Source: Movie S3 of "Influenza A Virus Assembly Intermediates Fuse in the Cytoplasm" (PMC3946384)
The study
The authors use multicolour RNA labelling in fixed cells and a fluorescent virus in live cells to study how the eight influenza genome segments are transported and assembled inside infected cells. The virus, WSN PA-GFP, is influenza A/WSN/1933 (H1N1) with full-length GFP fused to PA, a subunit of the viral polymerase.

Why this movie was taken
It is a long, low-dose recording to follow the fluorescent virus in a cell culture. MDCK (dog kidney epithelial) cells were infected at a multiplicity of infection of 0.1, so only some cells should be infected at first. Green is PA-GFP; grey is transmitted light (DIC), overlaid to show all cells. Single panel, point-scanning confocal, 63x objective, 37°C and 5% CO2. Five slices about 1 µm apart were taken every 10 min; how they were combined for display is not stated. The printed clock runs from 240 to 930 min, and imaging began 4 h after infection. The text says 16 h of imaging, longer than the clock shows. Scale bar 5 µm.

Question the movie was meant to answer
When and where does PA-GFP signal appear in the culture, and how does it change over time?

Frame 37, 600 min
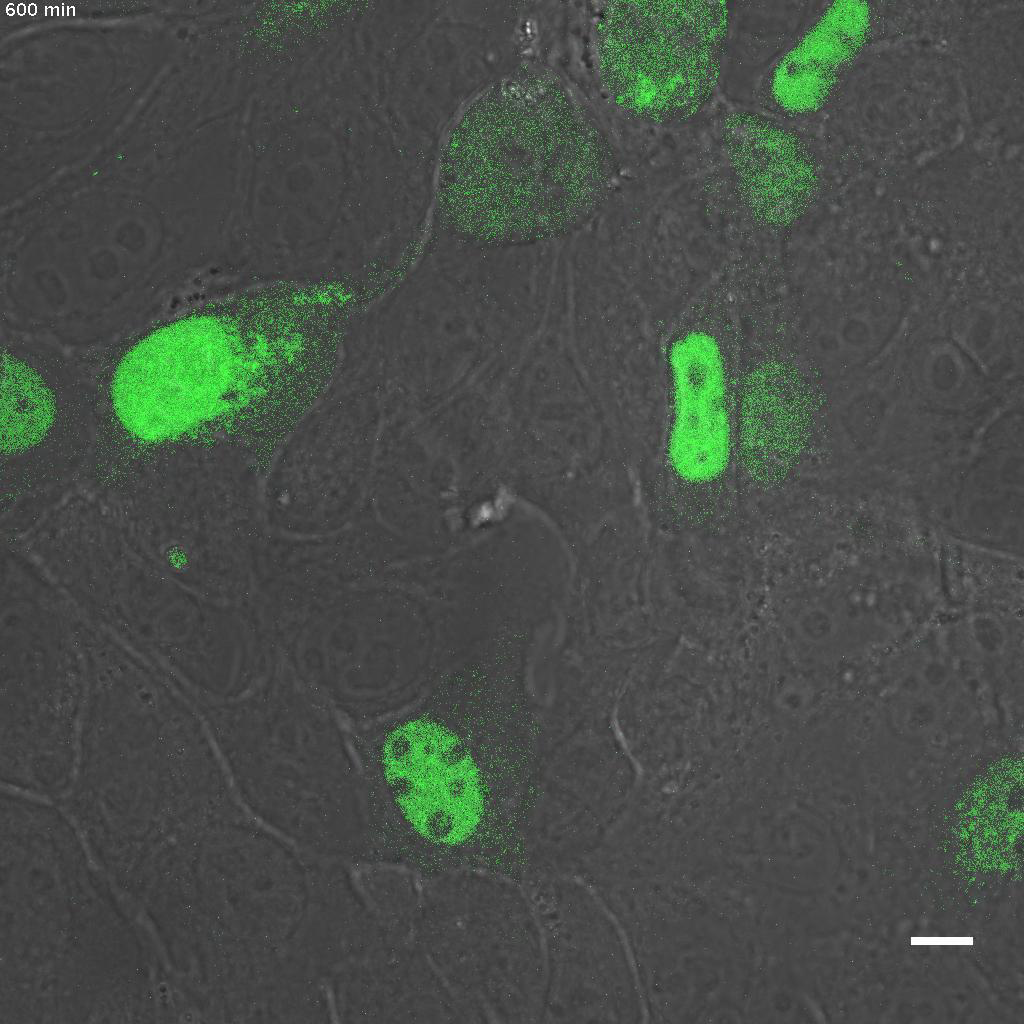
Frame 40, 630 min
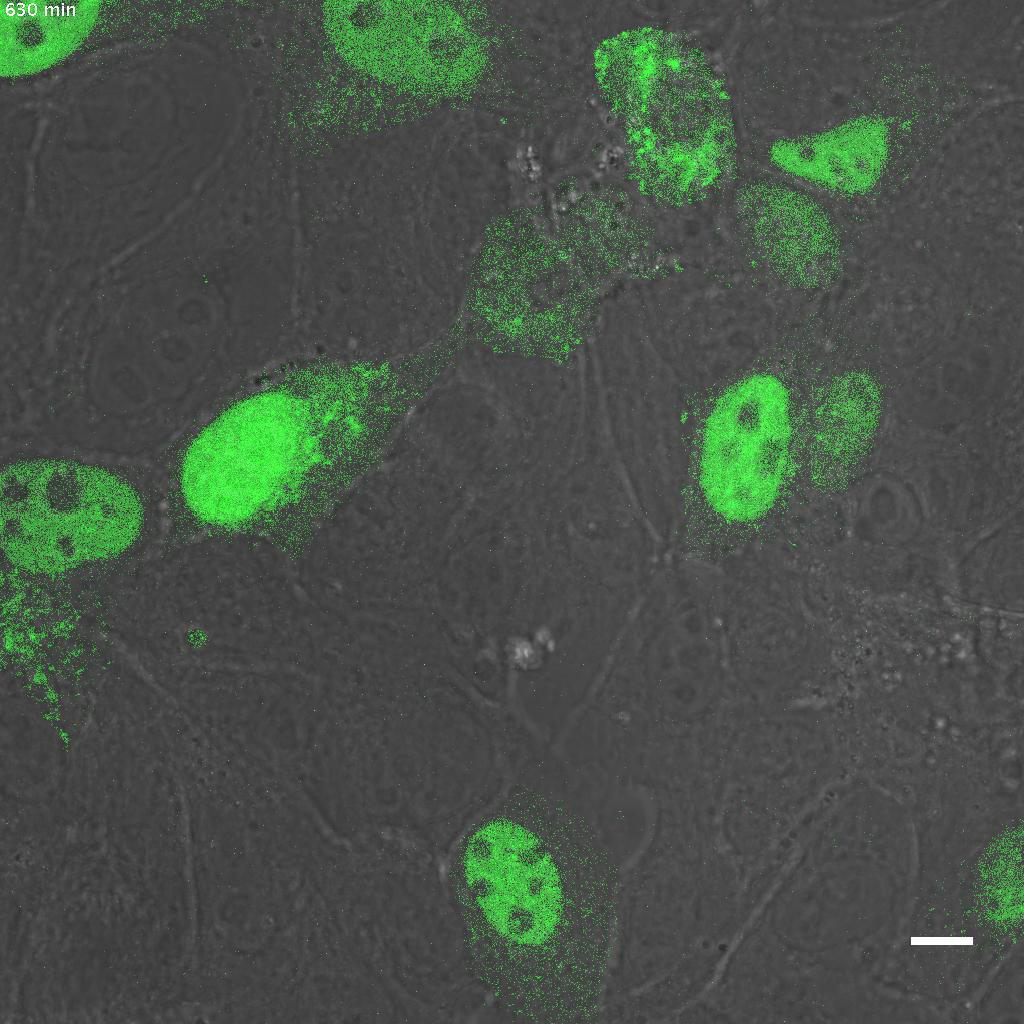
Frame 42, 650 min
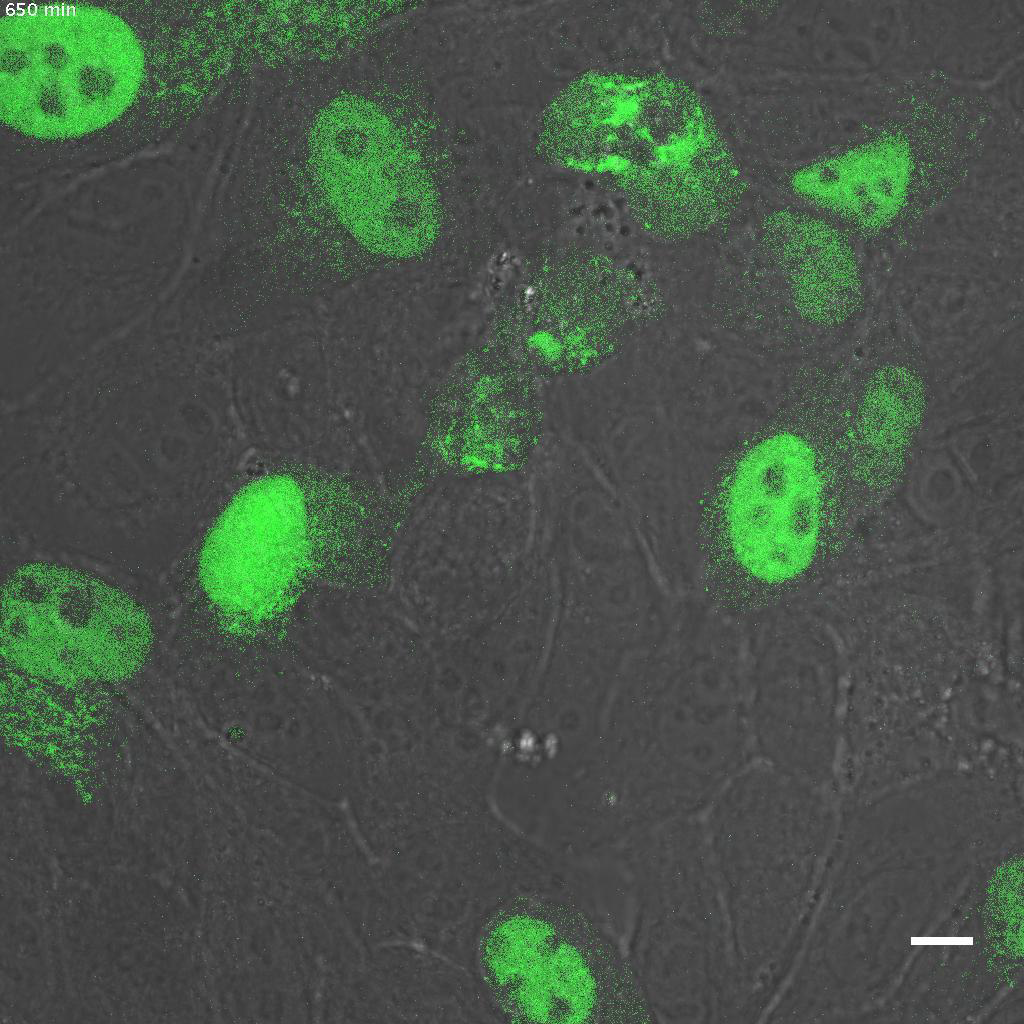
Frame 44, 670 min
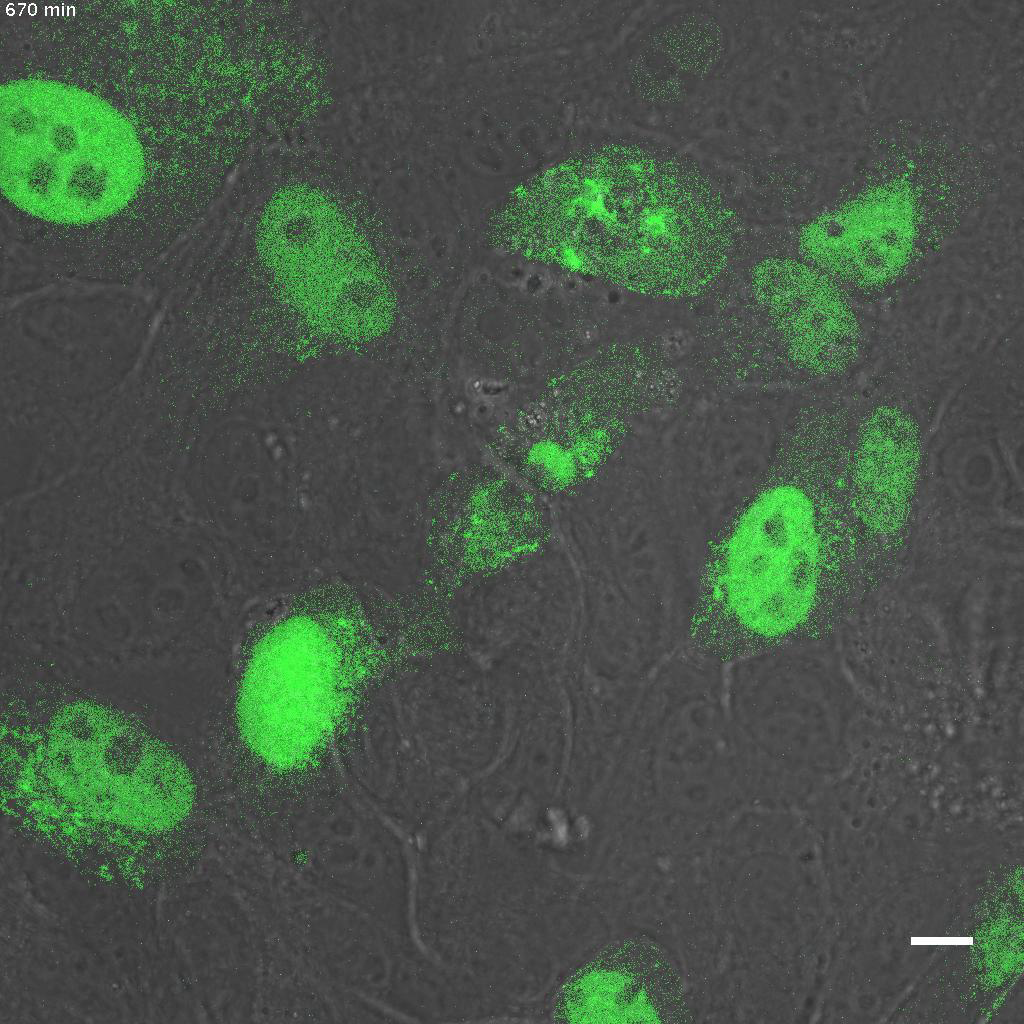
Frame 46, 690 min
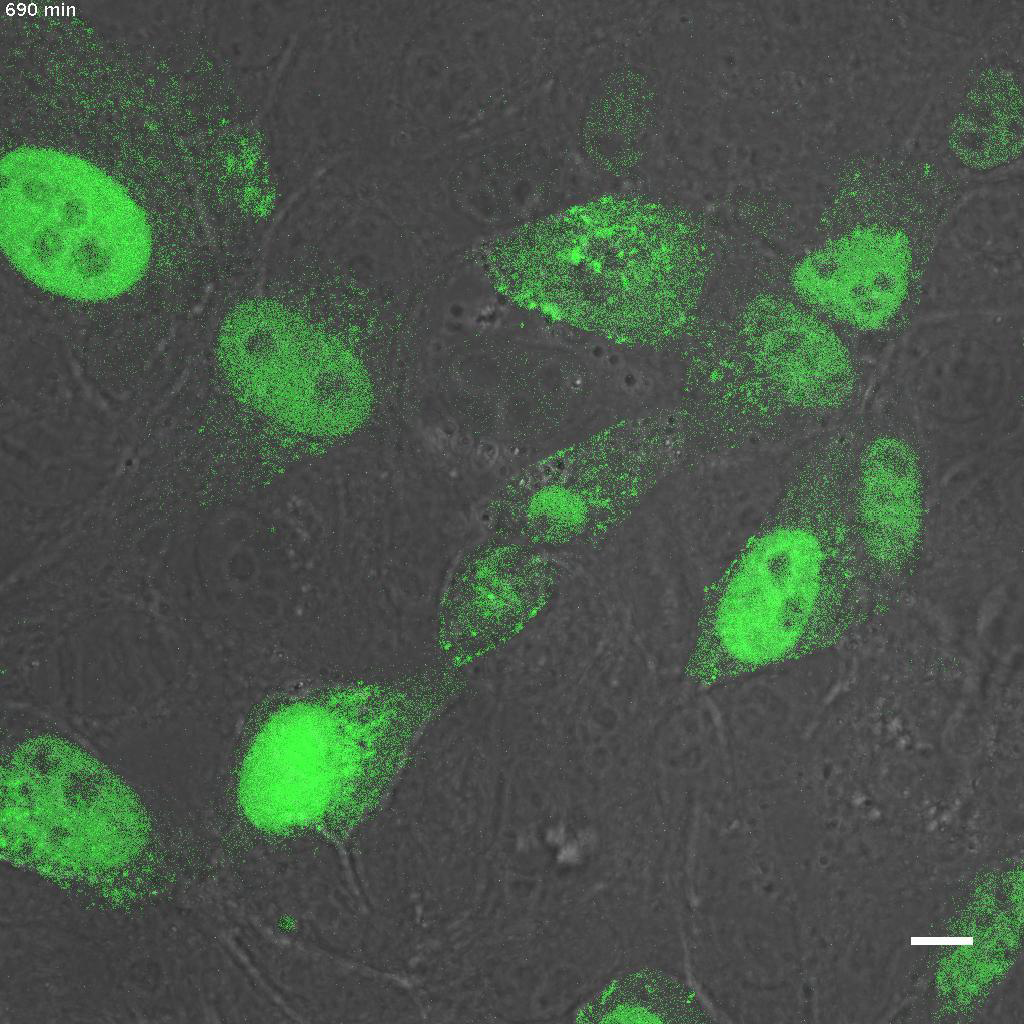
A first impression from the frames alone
Mitosis-like rounding after polymerase loading, with no bright nucleus afterwards and one lobe lost or rejoined. Frames: a sharply nuclear PA-GFP pool breaks into patches at 590 min, becomes dilute in a round cell by 600, looks like two lobes by 650, and is one traceable body by 760-790. No bright, void-bearing nucleus returns over about 4 h, and puncta later line the margins. Known: nuclear proteins mix with cytoplasm when the envelope breaks down and normally re-import afterwards. Inference: the cell entered mitosis while infected, then failed cytokinesis or failed to re-import PA, perhaps because most PA was already bound in cytoplasmic vRNPs. Abortive death, bending of one cell, or one daughter leaving focus remain possible.

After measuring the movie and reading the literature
Flu-infected cell divides, seems to re-merge, nucleus dim
One dog kidney cell full of flu polymerase went through what looks like mitosis, split into two lobes that appeared to merge again about an hour later, and did not regain a bright polymerase-filled nucleus; one neighbouring infected cell showed a weaker version of the same sequence.

A nuclear protein is freed when a cell enters mitosis and normally flows back once daughter nuclei reform. One infected cell in this movie follows the first half of that story and not, visibly, the second. There is no DNA or membrane label, no raw z-stack and no uninfected division to compare, so the cause cannot be tested here.

The first reader's description holds. Until 580 min the target has a void-bearing bright nucleus. At 590 min the pool breaks into patches; by 600 min the cell is round and evenly dim, mean green about 17 instead of about 41. Tools reveal a central bar without GFP, 77 by 25 pixels at 610 min, the shadow expected of a metaphase plate. Mitosis is an inference, but a strong one.

From 640 to 710 min there are two lobes. From 650 min the green between them is 1-13% of the dimmer lobe's peak, with a DIC line between them at 670-680 min. By outline the neck is less complete, 0.45-0.66 of lobe width until 690 min and 0.20-0.23 at 700-710 min. The gap then refills to 20, 28, 48, 90 and 100% while the upper lobe retracts. I read this as regressed division. One daughter sliding over or leaving is not excluded: summed green falls to about 0.6 of its peak at 760-790 min before recovering.

One neighbour, the 'upper exporter', rounds at the same time, shows a dark band at 630 min and a furrow at 640-650 min, and is one oval from about 660 min. It is weaker evidence: it is cut by the image edge until 620 min, and its solidity never drops below 0.93.

Neither cell (2 of 2) regains a bright nucleus. Centre-to-edge green in the target is 0.63-1.01 from 790 to 870 min, against 1.37-2.59 in neighbours at 810, 850 and 870 min. Some earlier values overlap, 1.41 in the target at 770 min and 1.21 in a neighbour at 730 min.

Bright clusters in the lobes resemble the telophase gathering of Rab11-FIP3 endosomes, but late export, damaged nuclei and light damage remain open. Fig 4C has two touching PA-loaded nuclei that may share one cell, a warning against any general import block.

The paper uses this movie only for spread, and the other movies are short interphase records. Eight searches found no influenza case; the nearest live study has no match for division. Any effect of infection is a hypothesis resting on two adjacent cells. The deciding test is DNA, membrane and NLS reporters in infected and uninfected divisions under the same light.

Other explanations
1) One daughter slides over, under or away from the other (0.25). For: sum dips to about 0.6 of its peak in frames 53-56; outline neck shows a real split at frames 47-48. Against: the upper lobe retracts continuously into the lower, the gap fills step by step, no separate fading lobe is seen, the sum later returns to 601-800k. Not excluded.
2) Fusion of two completed daughters (0.1, within rejoining). For: over an hour of apparent separation. Against: no known acid trigger; other touching infected cells stay distinct by eye.
3) Apoptosis or abortive rounding (0.03). Against: bar, symmetric lobes, respreading, survival for over 4 h.
4) Bending of one interphase cell (0.02). Against: loss of the nucleus, the bar, and a gap at 1% of lobe peak.
5) Ordinary late nuclear export, unrelated to division, explains the lack of nuclear PA (0.25 as main cause). For: cell 2 already had cytoplasmic signal. Against: the target switched within 10-20 min from almost wholly nuclear; late neighbours keep brighter centres.
6) A PA-bright nucleus outside the displayed planes (0.1). Against: neighbours' nuclei are displayed. Raw slices unavailable.
7) Light damage or the baseline rate of failed division in MDCK cells: compatible, cannot be separated here, and as likely as an effect of infection.

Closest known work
Nearest opened: PMC4792379 (keyword reading), live imaging of WSN with labelled vRNPs; same kind of experiment, no match for mitosis, division, binucleation or cytokinesis. PMC3310825 (opened by keyword): Rab11-FIP3 moves to membranes at centrosome and furrow as cells leave metaphase, and mutant forms raise binucleate cells; same place and time as the lobe clusters, but no virus. PMC3120830 (opened by keyword): vRNPs ride Rab11 endosomes; cytokinesis mentioned only as a known endosome function. PMC13709520 (influenza imaging review, opened by keyword): no match. Abstract only: PMC10996137 (Toxoplasma alters host cytokinesis); PMC9009290 (influenza G0/G1 arrest). What is left as new: a single-cell live record of polymerase through an infected division, with apparent regression (1 clear, 1 weaker cell) and no bright nucleus afterwards (2 of 2). Release of a nuclear protein at mitosis and occasional failed cytokinesis are textbook facts. Eight searches of openly licensed papers found no influenza case; that is weak evidence of absence.

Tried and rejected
Watershed masks failed at frames 37-38 (target, replaced by disc) and 51-56 (cell 2, left blank). Counting dark nuclei in the final bodies: holes are visible but some are no larger than nucleoli, so no count is claimed. Summed green as proof that both daughters were kept: varies 484-831k and is display-clipped, undecided. Centre/periphery as a before/after test within the target: not valid, the early mask holds nucleus only. The rounded unlabelled cell in frame 24 as an uninfected division control: rounded in only one frame, not usable.

